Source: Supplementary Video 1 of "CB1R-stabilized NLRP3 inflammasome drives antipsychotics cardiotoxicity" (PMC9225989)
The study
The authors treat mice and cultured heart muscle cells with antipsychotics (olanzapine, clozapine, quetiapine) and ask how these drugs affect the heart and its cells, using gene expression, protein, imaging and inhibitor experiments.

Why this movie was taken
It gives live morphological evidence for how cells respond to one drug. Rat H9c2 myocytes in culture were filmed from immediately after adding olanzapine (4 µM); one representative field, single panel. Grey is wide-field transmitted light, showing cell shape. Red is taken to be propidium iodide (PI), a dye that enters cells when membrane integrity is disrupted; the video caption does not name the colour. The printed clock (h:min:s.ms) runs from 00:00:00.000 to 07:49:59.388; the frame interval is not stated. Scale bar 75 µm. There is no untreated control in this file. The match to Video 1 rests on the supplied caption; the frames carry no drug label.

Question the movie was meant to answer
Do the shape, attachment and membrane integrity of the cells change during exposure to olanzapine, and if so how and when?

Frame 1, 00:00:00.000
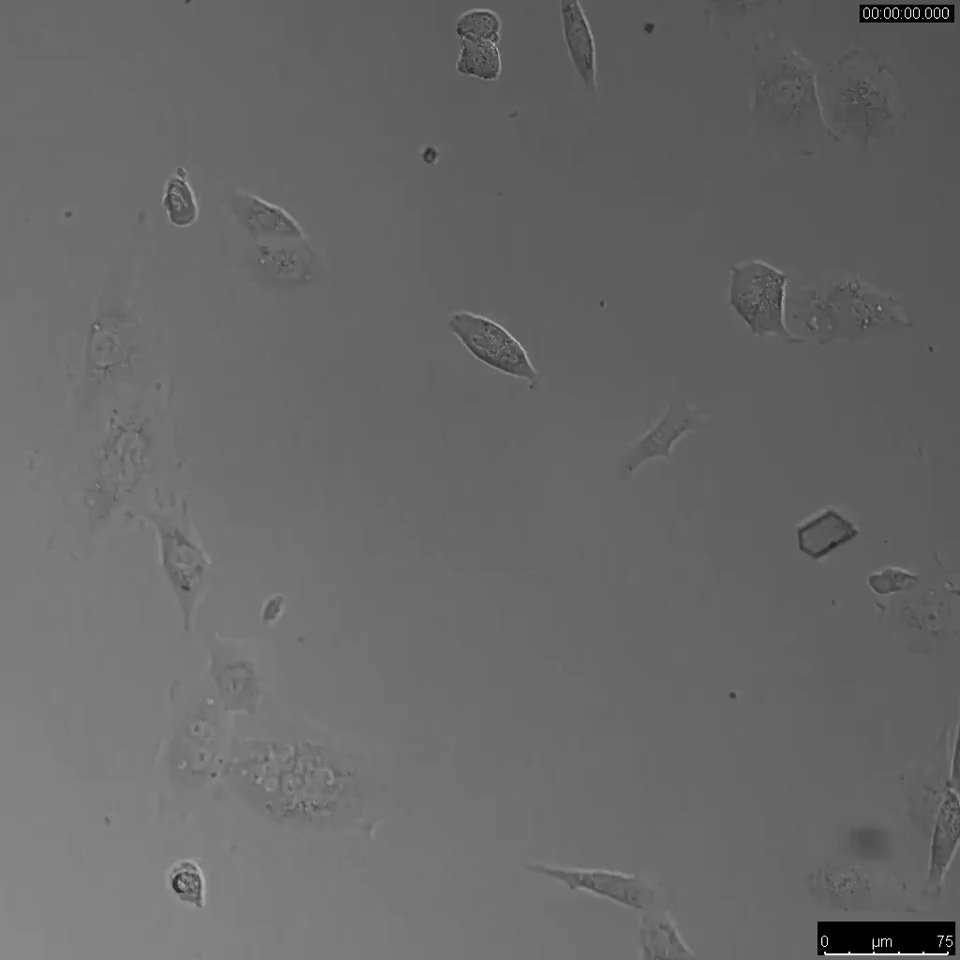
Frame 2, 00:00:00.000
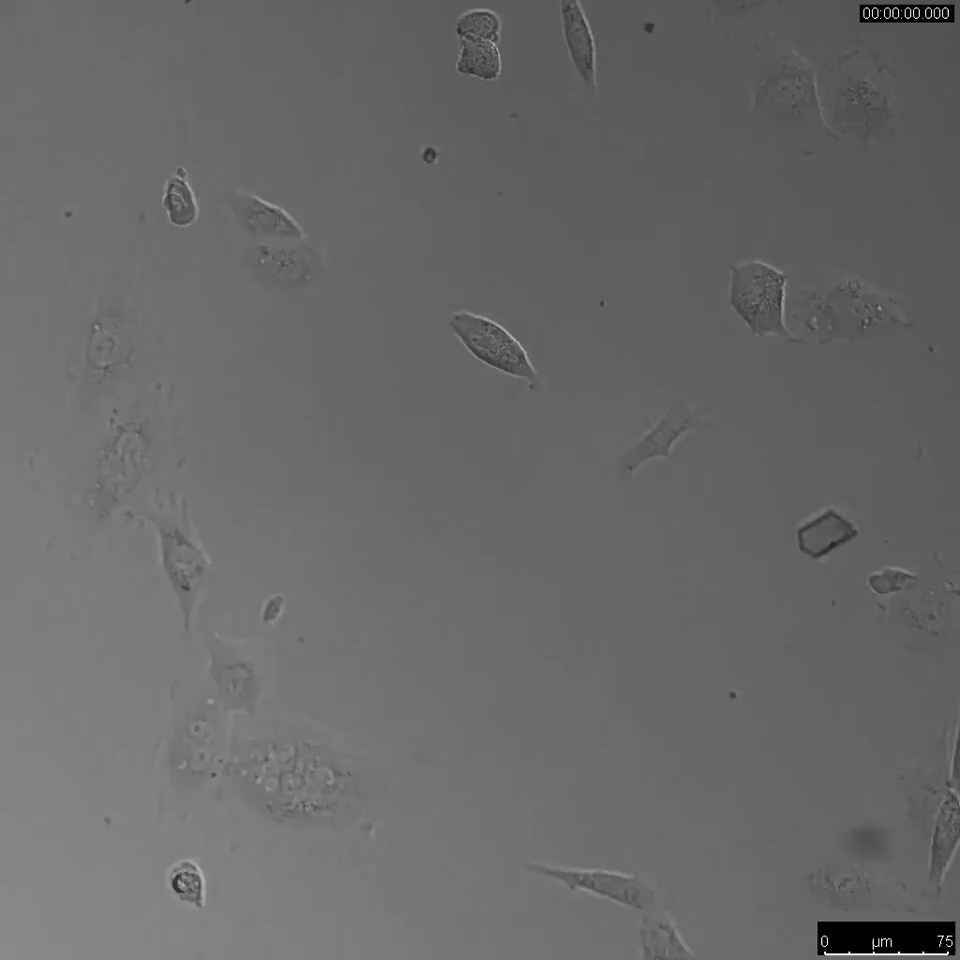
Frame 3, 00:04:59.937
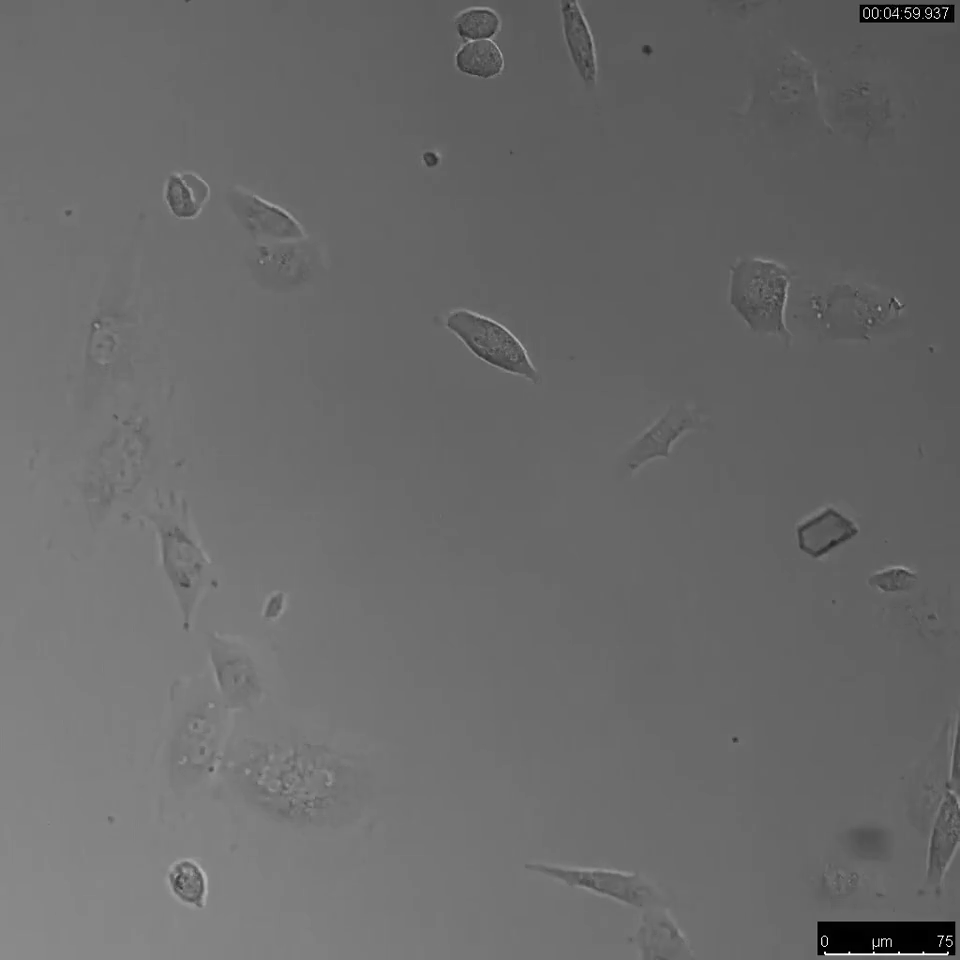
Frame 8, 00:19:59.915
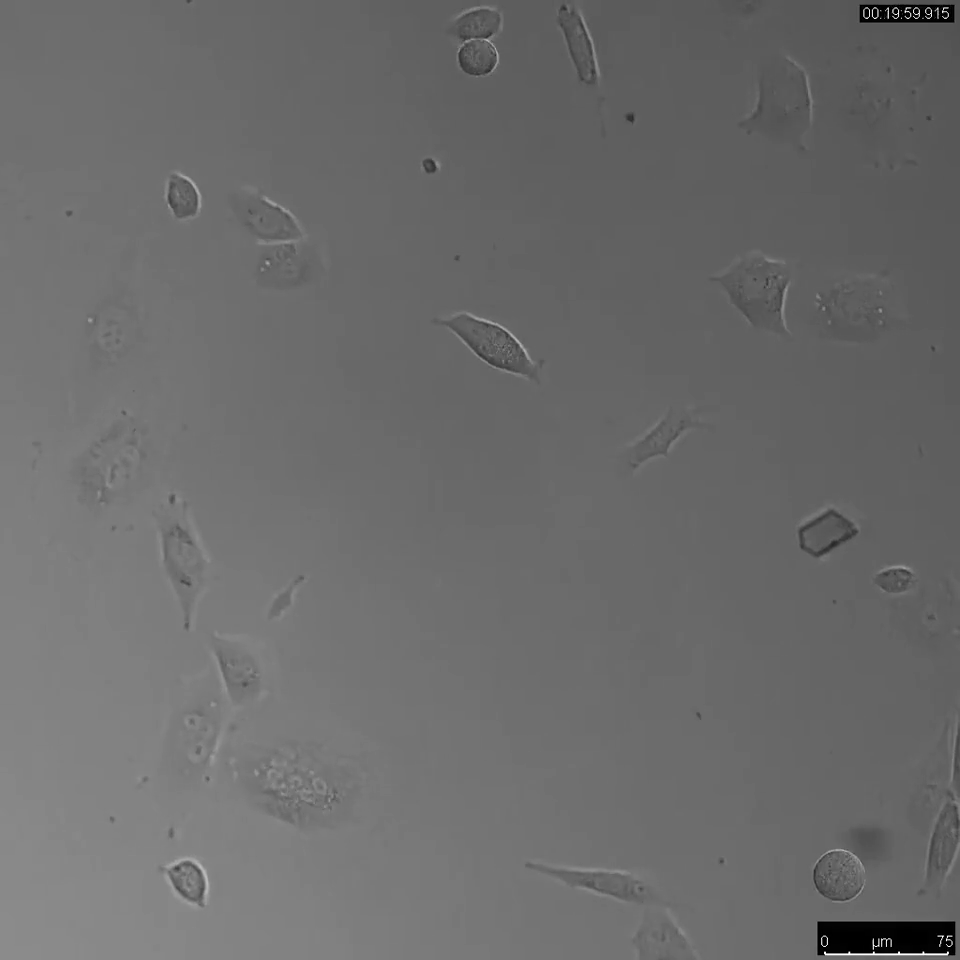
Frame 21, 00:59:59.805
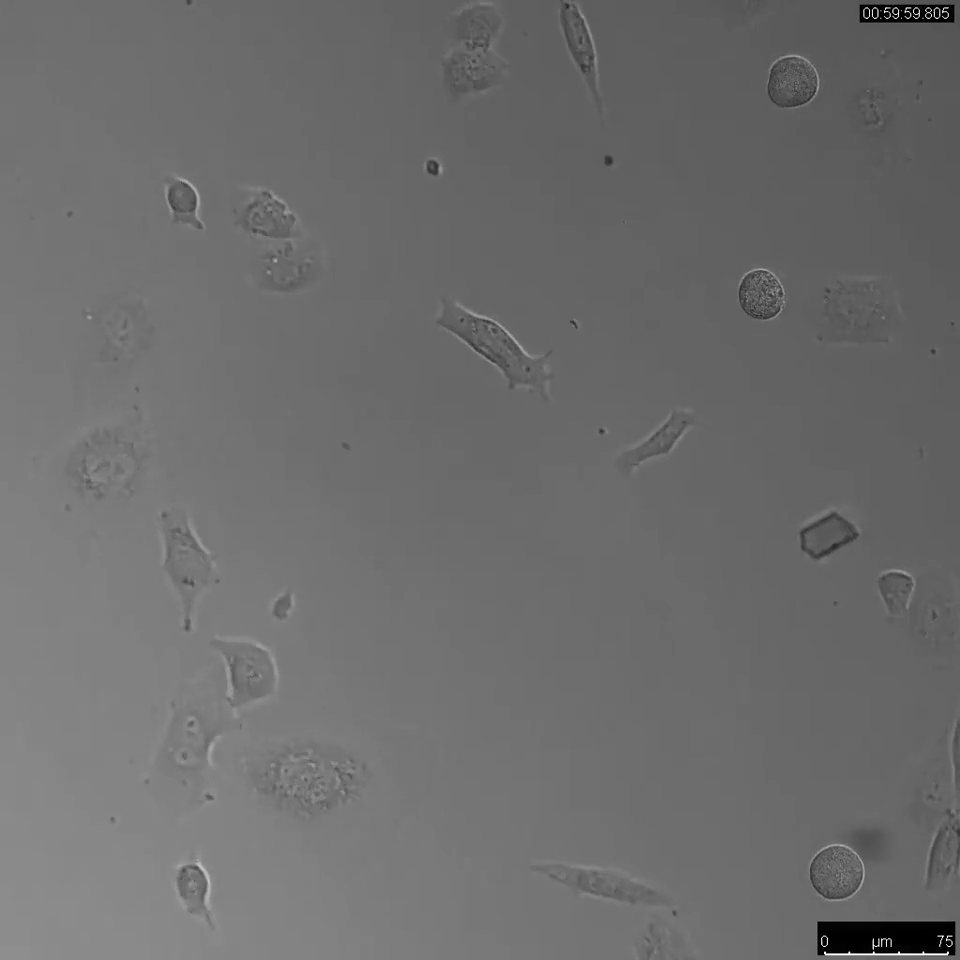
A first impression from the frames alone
The faceted crystal-like body shrinks and rounds throughout the movie, as if dissolving. Seen: the body starts as a sharply faceted hexagon, roughly 30 µm long. Its corners blunt from about 3-4 h, and by the end it is a small rounded ring about half that length. The notes set it aside as a fixed crystal. Inference: a dissolving crystal in the medium. If it is undissolved olanzapine, the cells' exposure is neither constant nor uniform. It could equally be a medium salt or a crystal of another additive. The shrinkage gives an internal clock of changing medium composition that the background does not mention.

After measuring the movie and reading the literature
Crystals beside the cells dissolve during filming
In one film of heart muscle cells given olanzapine, both of the two angular crystal-like bodies stay nearly unchanged for about 1.3 hours and then shrink, one vanishing and the other losing three quarters of its area, which suggests undissolved solid of unknown identity was dissolving in the liquid around the cells.

What could not be tested comes first: no drug-free movie exists, and nothing identifies the material or records pH or temperature. Cause and identity are therefore open.

The faceted body in the olanzapine movie is real and shrinks. It begins as an elongated hexagon 37 µm long (632 µm2) and ends as a notched ring 15 µm across (147 µm2), a loss of 77%. Its interior becomes mottled, a notch opens in one edge, and then the corners round. Threshold choice, drift and background do not explain this.

Two details change the first reader's account. Shrinkage is not continuous: the body is nearly unchanged until about 1.45 h and then recedes ever faster. And it is not alone: a smaller angular body loses area slowly, then quickly from about 1.28 h, and is gone by 2.6 h. So 2 of 2 angular bodies in this movie shrink. Dissolving crystals are the plain explanation, inferred from shape and kinetics.

The clozapine movie is a partial repeat, 1 of 2 solids. A dark clump rotates early without changing area, stops, and then from about 1.4 h loses 22% of both its area and its darkness, in all three lobes; a small square body does not shrink. The two clocks share millisecond jitter (r = 0.82), so both fields were probably filmed in one session. A chamber-wide change such as warming or CO2 settling could start the loss, but onset times depend on the fit by about 0.3 h, the two olanzapine-movie onsets do not overlap, and overall image change shows no step. I give it slightly under even odds.

Undissolved olanzapine is not the leading candidate: the dose is about 34-fold below the quoted water solubility (PMC6332009), and a 1.3 h lag is not expected. Cystine dissolves at a comparable rate (PMC11465997), which does not identify it. A non-constant drug dose is not shown.

The paper passages read do not mention the bodies and Fig. 1o crops them out; supplementary figures could not be viewed. Separately, 7 of 7 testable clock labels in Fig. 1o match the other drug's movie. Crystals can activate inflammasomes in phagocytes (PMC3952259), but no uptake was seen here.

In sum: an ordinary dissolving solid, useful as a warning that the medium was probably not at steady state and that drug-free wells are needed.

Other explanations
1. Undissolved olanzapine (about 0.2). For: poorly soluble (0.043 mg/mL in water, quoted in PMC6332009), forms plate-like hydrates within 6 h in water. Against: 4 µM is about 1.25 µg/mL, some 34-fold below that solubility, so a lag of 1.3 h is not expected. If 10 µm thick, the large body would hold about 26 pmol in a 0.34 mm2 field; at that density a 35 mm dish (about 960 mm2) would hold about 70 nmol, against 8 nmol for 2 mL at 4 µM. Thickness, volume and density are assumptions and this is one field, so the argument is weak. Not tested chemically.

2. Medium component or salt such as cystine, phosphate or carbonate (about 0.5). For: 1 solid also shrinks in the clozapine dish with a similar onset; published cystine loses 3 ± 1 µm2/min in saline, against about 1-1.6 here. Against: no chemistry; cystine loss is reported as linear, here there is a lag and acceleration; 1 of 4 solids does not shrink.

3. Shrinking dead cell (under 0.03). Against: straight facets, no blebs, no visible red stain.

4. Focus drift or threshold effect for the whole change (under 0.03). For: speck contrast changes near 1.6 h. Against: loss of the small body, threshold independence, stable rim.

5. Small body drifts or detaches rather than dissolves (about 0.05). For: it tumbled and moved once early. Against: area falls smoothly for over 1 h before it vanishes.

6. Clump rotates or compacts: tested and largely rejected; slow sinking out of focus is not excluded.

7. Separate lags with no shared trigger (about 0.55).

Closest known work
Nearest opened: PMC11465997 (passages): single hexagonal cystine crystals dissolving under a microscope, measured by area over hours, strongly pH dependent. Same: a faceted crystal, area measurement, time scale. Differs: known compound, no cells, linear loss, no lag. What is left as new is only the occurrence: unreported dissolving solids with a lag in a published drug movie; no new principle.
PMC9225989 (source, opened in passages): same movie; bodies not mentioned.
PMC6332009 (opened, passages): olanzapine solubility and plate-like hydrates; no culture medium, no single crystal followed.
PMC8879660 (opened, passages): precipitates of weakly basic drugs and redissolution in gut media; other drugs, no culture.
PMC3952259 (opened, abstract): cystine crystals trigger caspase-1-dependent IL-1beta release in primed blood cells after uptake. Relevant to the source's inflammasome claim, but no uptake of a body was seen here.
Not opened (listing only): PMC2909263, cholesterol crystals and NLRP3; PMC10858865, stage incubators; PMC13300673, nominal versus effective concentrations.

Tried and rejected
First crops were misplaced; replaced by a check. Area linear in time after 1.5 h fits less well (R2 0.986) than area^1.5 (0.997) or area^2 (0.996), so no kinetic law is claimed. A hinge with a quadratic over the whole movie put the large body's onset near 1.1 h, and two-line fits of the clump over 4 h gave 1.04-1.12 h; local fits to 2.3 h give 1.45 and 1.37 h and are used, so onset depends on the model by about 0.3 h. Threshold 30 on the clump was unstable. Rotation and compaction of the clump were tested and do not account for its loss. No step near 1.3 h was found in overall frame change of either movie. The square body fluctuates and does not shrink. The fading speck was not counted. Distance from the body against cell death was not tested: too few cells.

